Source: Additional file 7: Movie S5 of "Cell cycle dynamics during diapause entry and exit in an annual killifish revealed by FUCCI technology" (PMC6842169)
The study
The authors made transgenic Nothobranchius furzeri carrying FUCCI cell cycle reporters under the zebrafish ubiquitin promoter, and filmed living embryos around diapause, a natural developmental arrest. Diapause II falls at mid-somitogenesis.

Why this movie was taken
It compares four double-FUCCI embryos, one per panel (2 x 2), filmed over exit from diapause II. They were kept for weeks at 22 °C, then imaged at 26 °C. Nuclear green (Azami-Green-Geminin) reports S/G2/M; nuclear red (Kusabira-Orange-Cdt1) reports G1/G0; cells with neither are between M and G1, and cells with both are in part of G2. The large, evenly spaced red nuclei over the yolk belong to the enveloping layer; the elongated band is the embryo axis. Confocal projections of the upper half of each egg (about 500 µm), normally scanned every 10 min. No clock or scale bar is visible in the frames supplied. The lower-right panel is black in the last frame, probably because that recording is shorter (unsure).

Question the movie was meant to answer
Do the cell cycle reporters and the shape of the embryo change around exit from diapause II, and if so when, where, and how similarly in the four embryos?

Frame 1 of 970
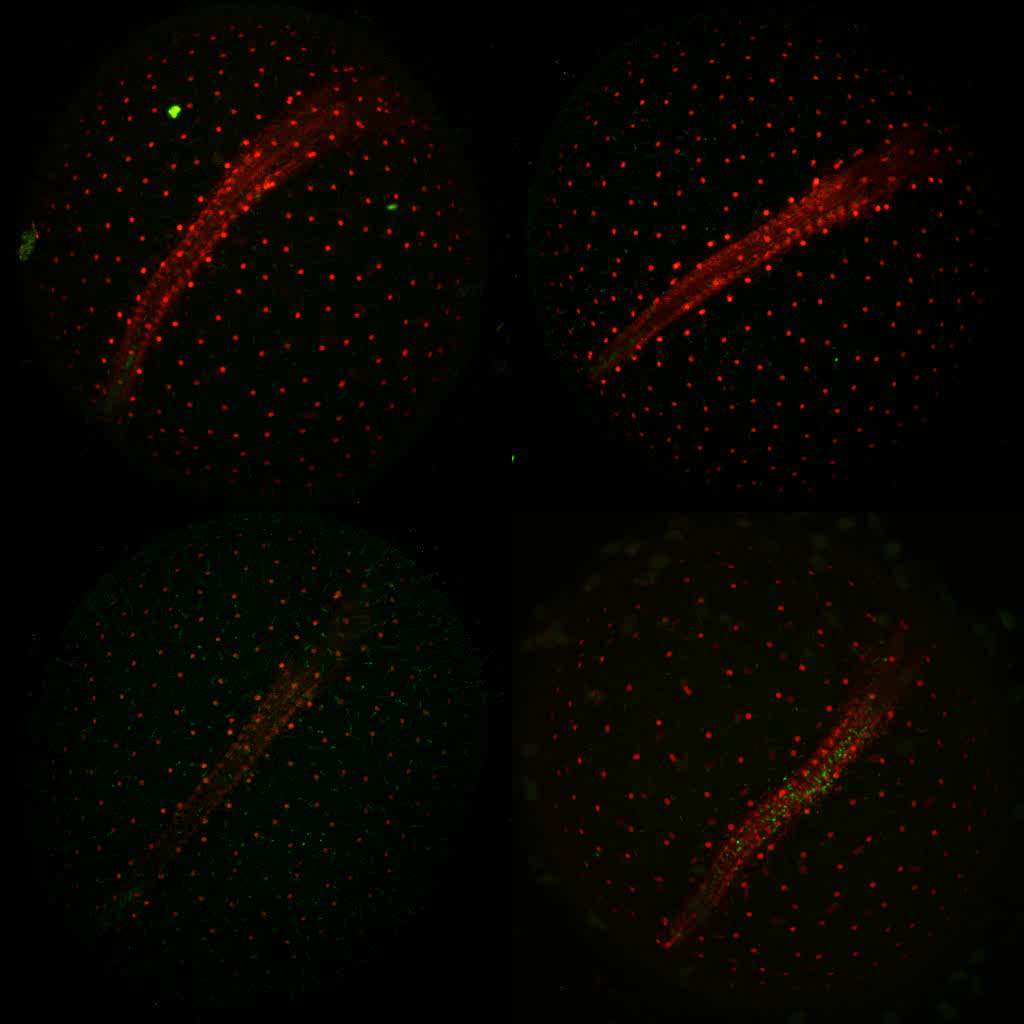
Four killifish embryos lie as slender axes on large yolks, each wrapped in an enveloping layer, the thin epithelium that covers the whole egg surface. The FUCCI reporters follow regulated proteolysis: in cycling cells, Cdt1 is destroyed as S phase begins and Geminin at the end of mitosis, so each nucleus reports its phase. Diapause II halts development at mid-somitogenesis, and the experiment asks whether cells leave G1/G0 after warming, and whether this precedes or accompanies growth of the axis.

Three embryos appear largely arrested. Cdt1 dominates their narrow axes, as expected if most cells are held in G1/G0, although the lower-left embryo is dim and harder to judge. A weak Geminin signal persists at the thin end of these axes, probably the tail bud, so a few cells there may be in S/G2/M; one frame cannot show whether they are advancing or paused.

The lower-right embryo differs: many small Geminin-positive nuclei fill the middle of its axis and extend toward the broader, presumably head, end. It may already be re-entering the cycle, or may never have arrested as deeply. Its axis is still slender, so any cycling has not yet visibly enlarged it. In all four, the widely spaced enveloping-layer nuclei retain Cdt1, consistent with a non-dividing epithelium.

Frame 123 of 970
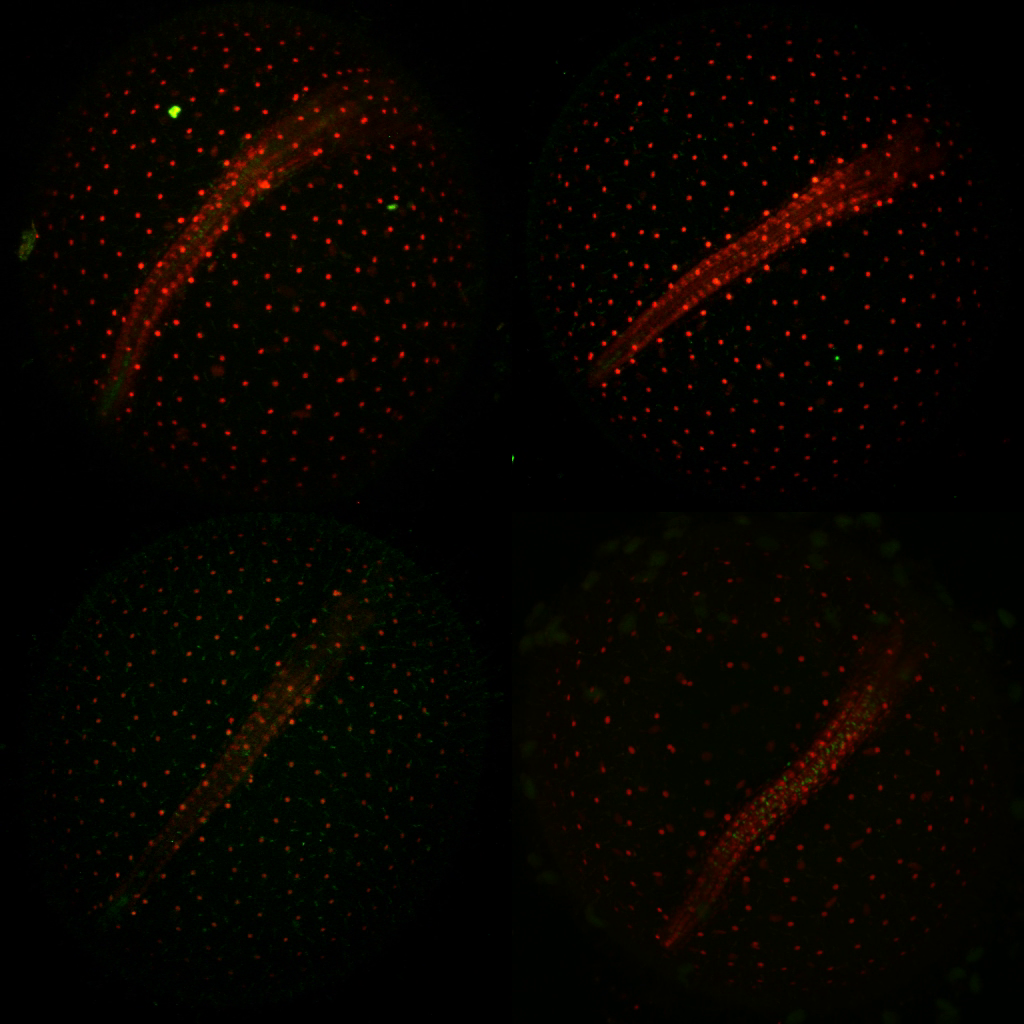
The upper-left embryo is probably starting to leave arrest. For most of this interval, about 4.7 hours if each 10-minute scan spans roughly four movie frames (2.3 minutes per frame), its axis stays Cdt1-dominated; only at the end does a faint Geminin signal appear along the trunk and into the broader, presumably head, end. Geminin accumulates once cells enter S phase, so many G1/G0 cells may be resuming the cycle within a few hours of each other. Such breadth would suit an embryo-wide cue better than spread from the tail bud, but later frames must confirm it. The axis has not thickened, so the reporter shift precedes visible growth here.

The upper-right and lower-left embryos remain arrested despite the same warming, so temperature alone does not set the timing.

In the lower-right embryo, the Geminin-positive nuclei dim but do not become fewer: about fifty remain along the axis among Cdt1-positive ones. They give no clear sign of dividing and settling in G1. Its enveloping-layer nuclei and background dim too, so weaker detection explains part of the change, and these cells may simply be paused or cycling slowly.

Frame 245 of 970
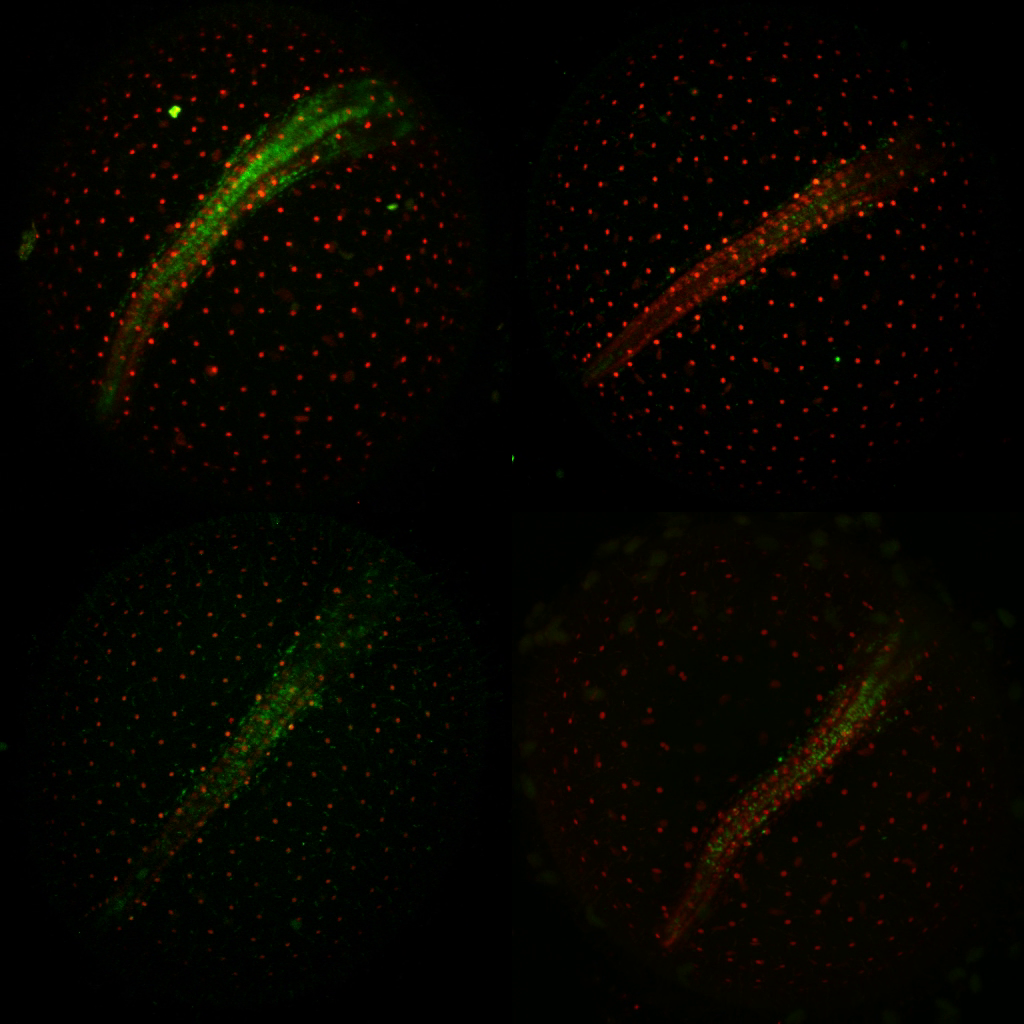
All four embryos now show Geminin rising in the axis, so cells that sat in G1/G0 are probably entering S phase. Onset is staggered: the upper-left embryo leads, with a clear rise about 6 hours into the movie, and the other three follow some 2 to 3 hours later, close to one another. The upper-right embryo looks latest partly because its strong Cdt1 hides an early Geminin rise in the anterior trunk.

In the upper-left embryo, Geminin climbs steadily over most of these 4.7 hours as Cdt1 fades from the axis, with no sudden switch. It builds most strongly in the anterior trunk and head, while the posterior trunk keeps more Cdt1. This supports broad re-entry with an anterior bias, and argues against a wave from the tail bud. Small Geminin-positive nuclei also appear along the axis flanks, so re-entry probably includes lateral tissue.

In the lower-right embryo Geminin recovers and labels more nuclei, so its early dimming was not a move into lasting G1. Enveloping-layer nuclei keep Cdt1, so re-entry is tissue-specific. The axes have barely lengthened, so the cycle shift still precedes obvious growth.

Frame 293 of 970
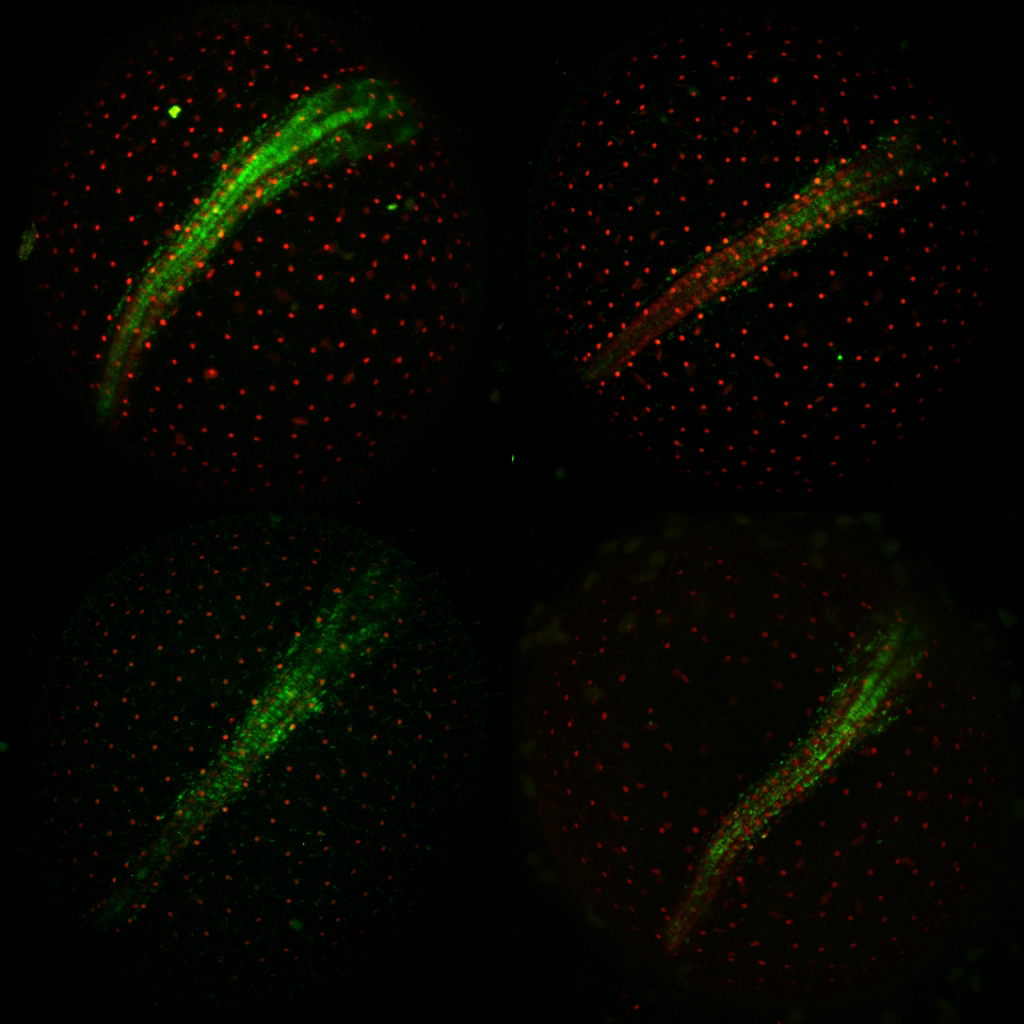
Cells in all four axes continue moving from G1/G0 towards S/G2/M. Over these 1.8 hours Geminin rises gradually, with no abrupt step. In the upper-left embryo the posterior trunk, which had kept more Cdt1, gains Geminin quickly but is still mixed and only about half as bright as the anterior trunk, so it is starting to catch up. The upper-right embryo shows the same order: Geminin builds in its anterior trunk and along the flanks while its posterior trunk remains mostly Cdt1-positive. A shared anterior-first bias on different schedules suggests that each embryo sets its own start, then follows a similar programme, although thicker anterior tissue could exaggerate the difference.

In the lower-right embryo, small Geminin-positive nuclei multiply beside the anterior axis, supporting re-entry in lateral tissue; existing cells switching reporter could explain this without division. Geminin's net rise suggests entry into S phase still outpaces its loss after mitosis. Enveloping-layer nuclei keep Cdt1, and axis length barely changes, so cycling still leads visible growth.

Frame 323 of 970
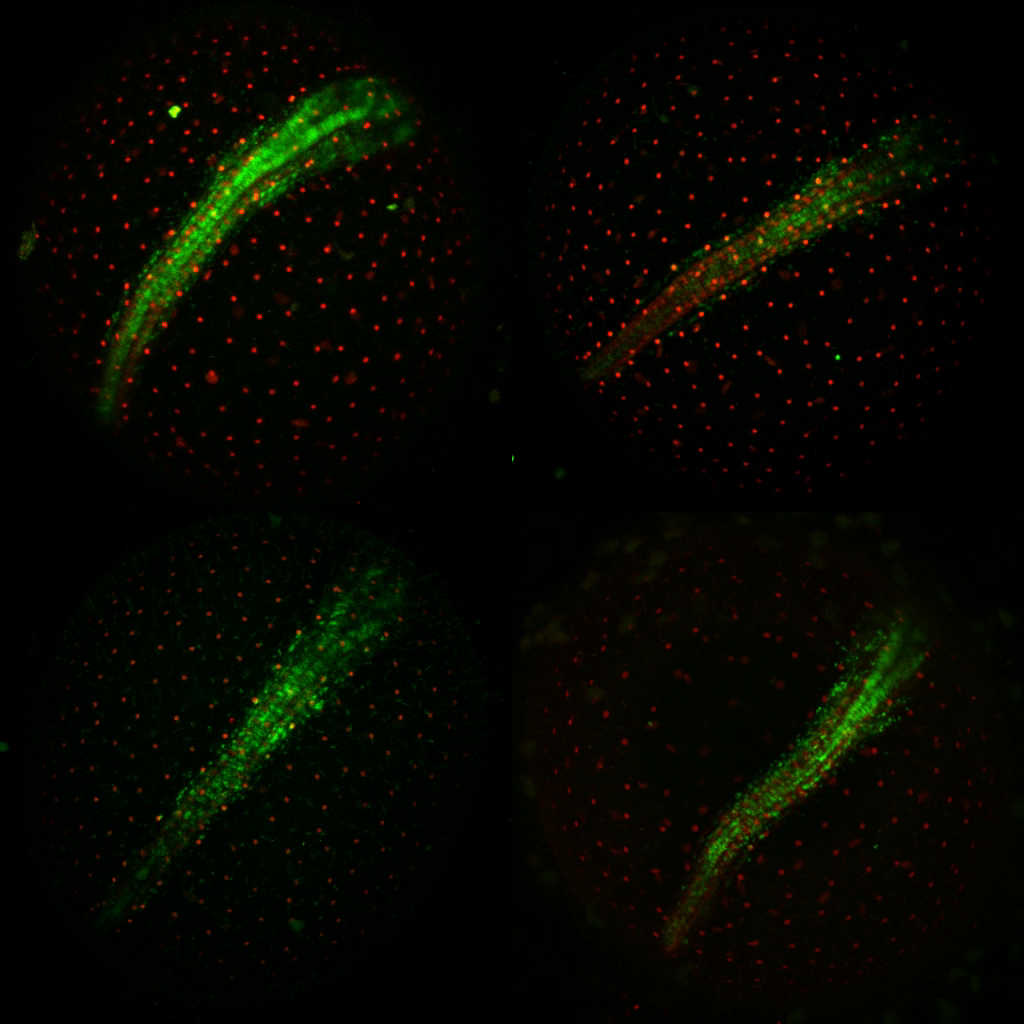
Cells in all four axes keep building up Geminin over these 1.2 hours, extending the gradual shift from G1/G0 towards S/G2/M. In the upper-left embryo, Geminin strengthens in the head and trunk, while its posterior trunk still holds a Cdt1-rich strip along one side. The upper-right embryo is latest behind its anterior trunk: Geminin rises in its head and anterior trunk while Cdt1 persists further back. The lower-left embryo brightens towards its head, and the lower-right one along its neural bands and flanks.

Geminin accumulates through S and G2, so brighter tissue could mean more cells entering S phase, more reporter per cell, or both. No embryo shows the coordinated fall in Geminin that synchronous mitoses would cause, so cells are probably out of step or still in their first S/G2. The axis ends hardly move and enveloping-layer nuclei keep Cdt1, so elongation still lags behind cell-cycle re-entry.

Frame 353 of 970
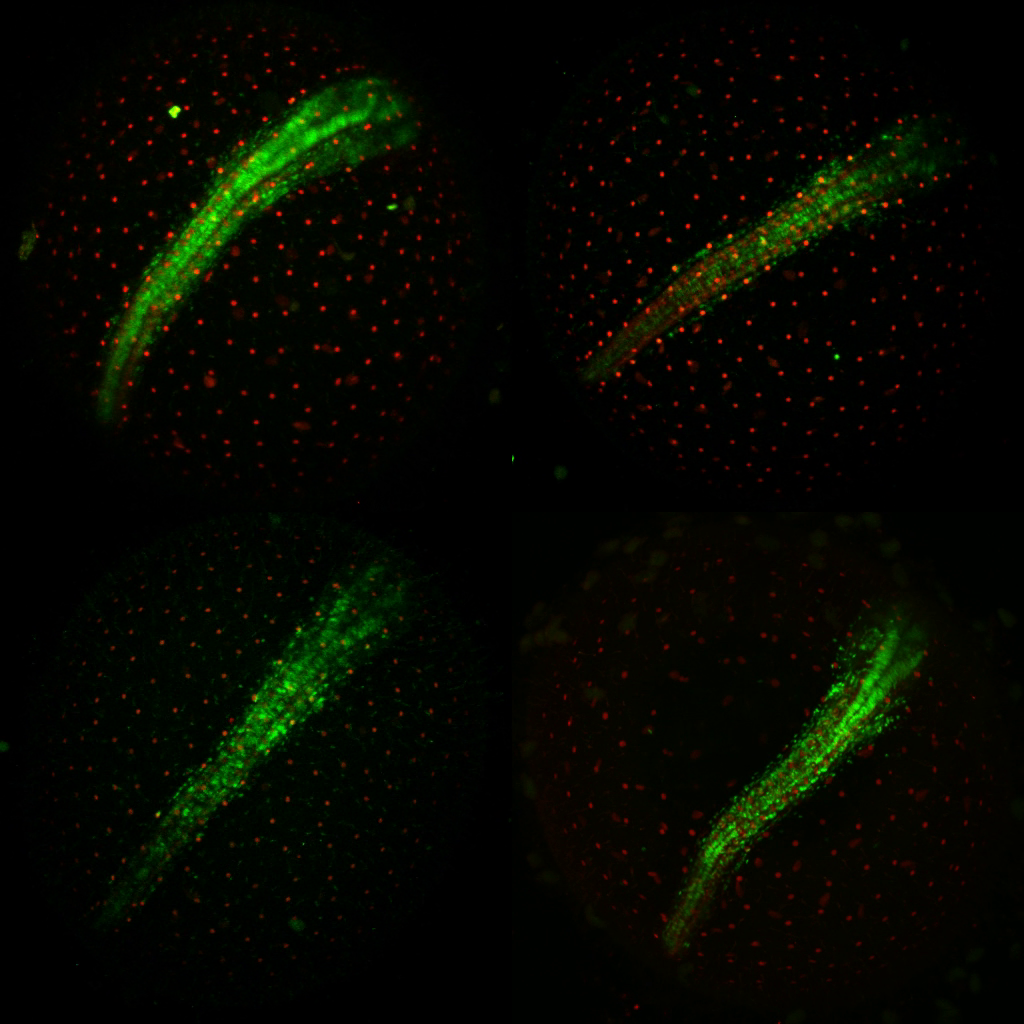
Cells in the trunk and tail keep moving from G1/G0 towards S/G2/M over these 1.2 hours, and the change is now clearest in the lower-right embryo. Its trunk fills in with Geminin-positive nuclei, and the narrow tail region, still rich in Cdt1, begins to gain Geminin. This anterior-first, tail-later order resembles that of the upper-left embryo, so posterior cells probably respond later rather than staying arrested.

The upper-left embryo changes least in front: Geminin in its anterior trunk is close to level, its head still gains slightly, and its posterior trunk keeps rising as the Cdt1-rich strip fades. Its anterior trunk cells may be approaching a balance between S-phase entry and Geminin loss at mitosis, or remain in S/G2; few points in the image are saturated, so the levelling is not a detection limit. The lower-left embryo gains Geminin along its trunk, and the upper-right still keeps Cdt1 posteriorly.

Axis length stays nearly constant and enveloping-layer nuclei retain Cdt1, so re-entry remains largely confined to embryonic tissue and still precedes obvious elongation.

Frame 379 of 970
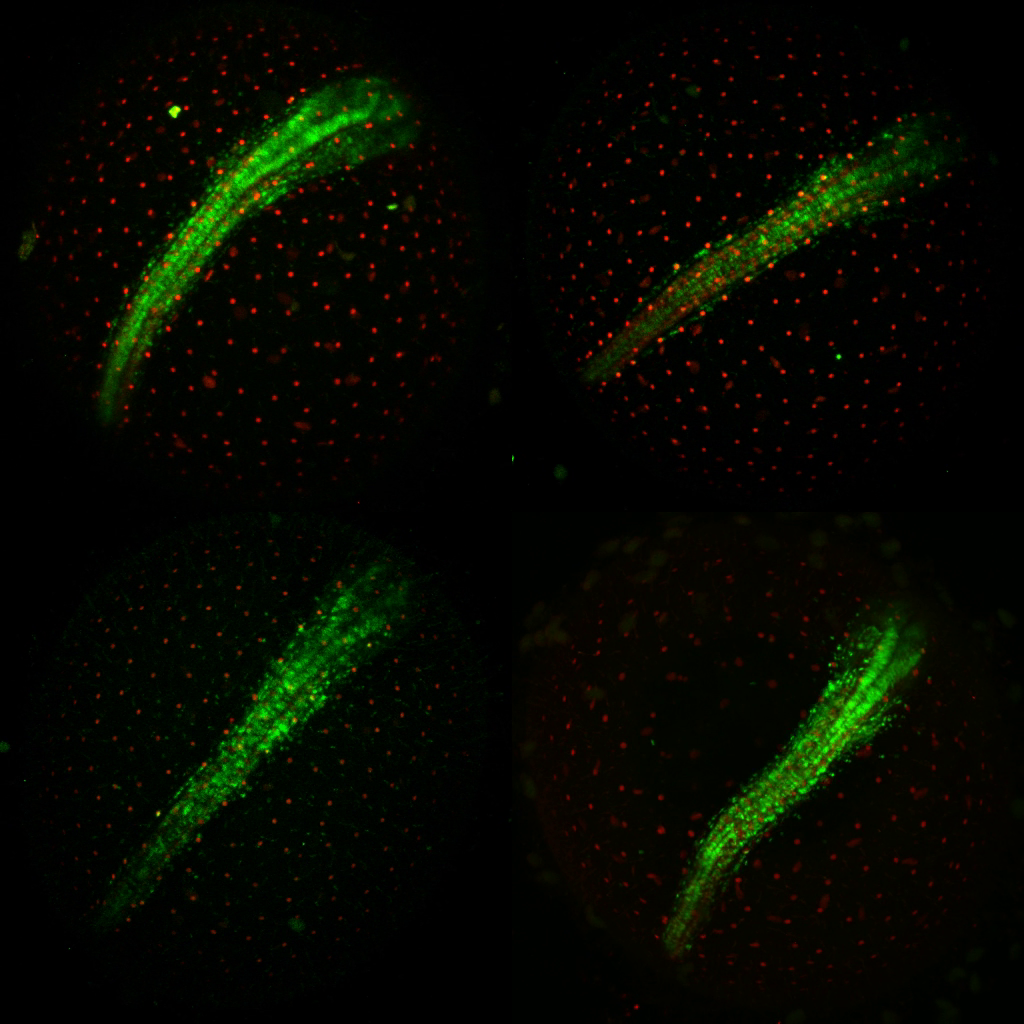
Cells in the lower-right embryo's trunk are still entering S/G2/M, and this is the clearest change over this hour. Geminin rises by roughly a fifth to a third along its trunk, and its tail also gains Geminin while Cdt1 there stays level, so posterior re-entry continues on top of persisting Cdt1-positive cells. The Geminin-labelled band becomes slightly broader with little lengthening. The Cdt1-labelled core keeps its width, so flank cells that were already there and have just switched on Geminin explain the broadening better than thickening of the axis.

The other embryos also gain, mainly further back. In the upper-left embryo, Geminin in the anterior trunk is on a plateau, with no collective drop that would mark synchronous mitosis, while its posterior trunk and tail still rise. The lower-left embryo gains a little along its trunk. The upper-right embryo gains Geminin through its middle and posterior trunk but keeps Cdt1 posteriorly, so it remains the latest there. Enveloping-layer nuclei still hold Cdt1, which suggests that whatever releases the axis from arrest does not push this epithelium into S phase.

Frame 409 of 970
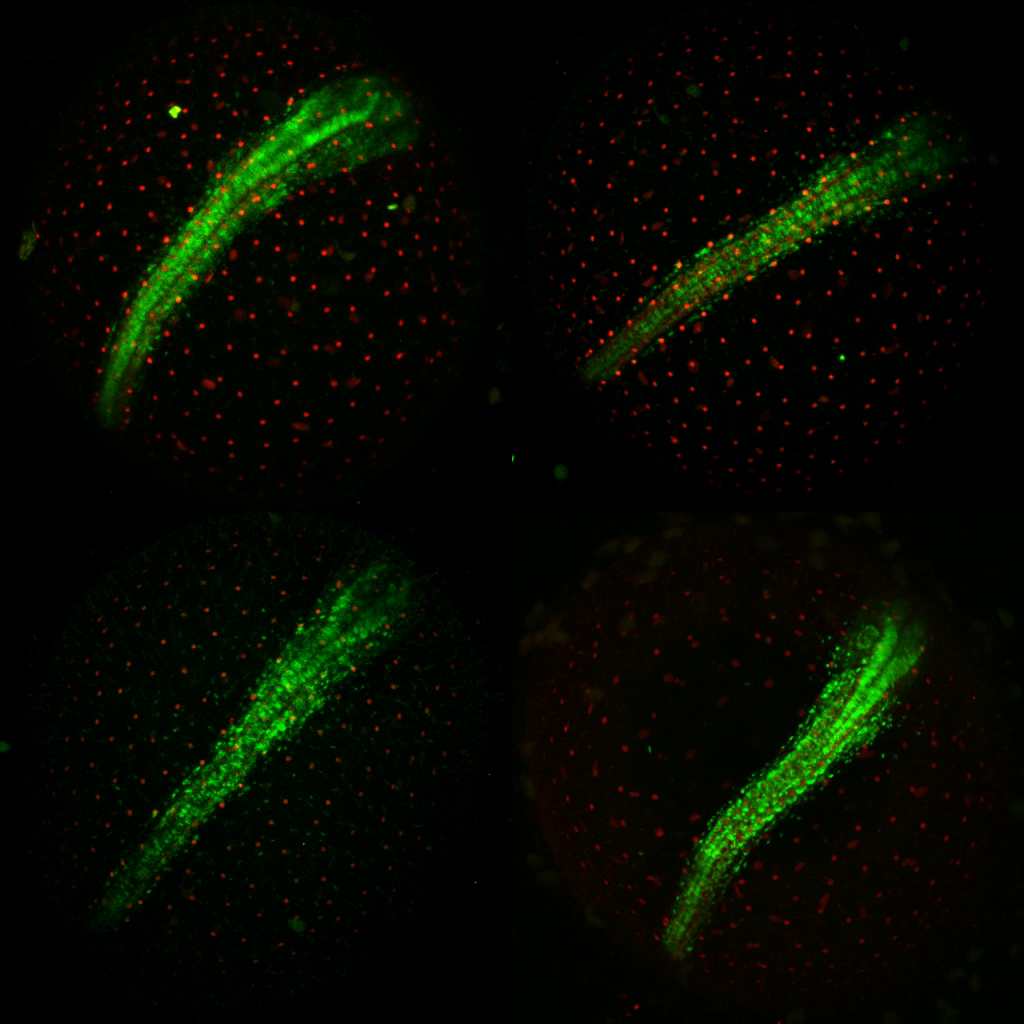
Cells further back along the axis make a growing share of those entering S/G2/M. Over these 1.2 hours, Geminin rises most in the tail region of the upper-left embryo and its posterior Cdt1-rich strip fades, while Geminin in its head stays level and in its anterior trunk dips slightly. The upper-right embryo, still the latest posteriorly, follows the same course: Geminin gains on Cdt1 through its middle and posterior trunk and faintly towards the tail. Posterior cells therefore look delayed rather than excluded, and the anterior plateau would fit S-phase entry roughly balancing Geminin loss at mitosis.

In the lower-right embryo, Geminin-positive nuclei line the trunk flanks more densely and the tail moves further towards Geminin. Beside its head, a rounded outline of labelled tissue becomes clearer, possibly an optic vesicle already present before arrest and now revealed by its reporter.

Axis length and the Cdt1-positive enveloping layer barely change, so cell-cycle re-entry still outpaces obvious growth.

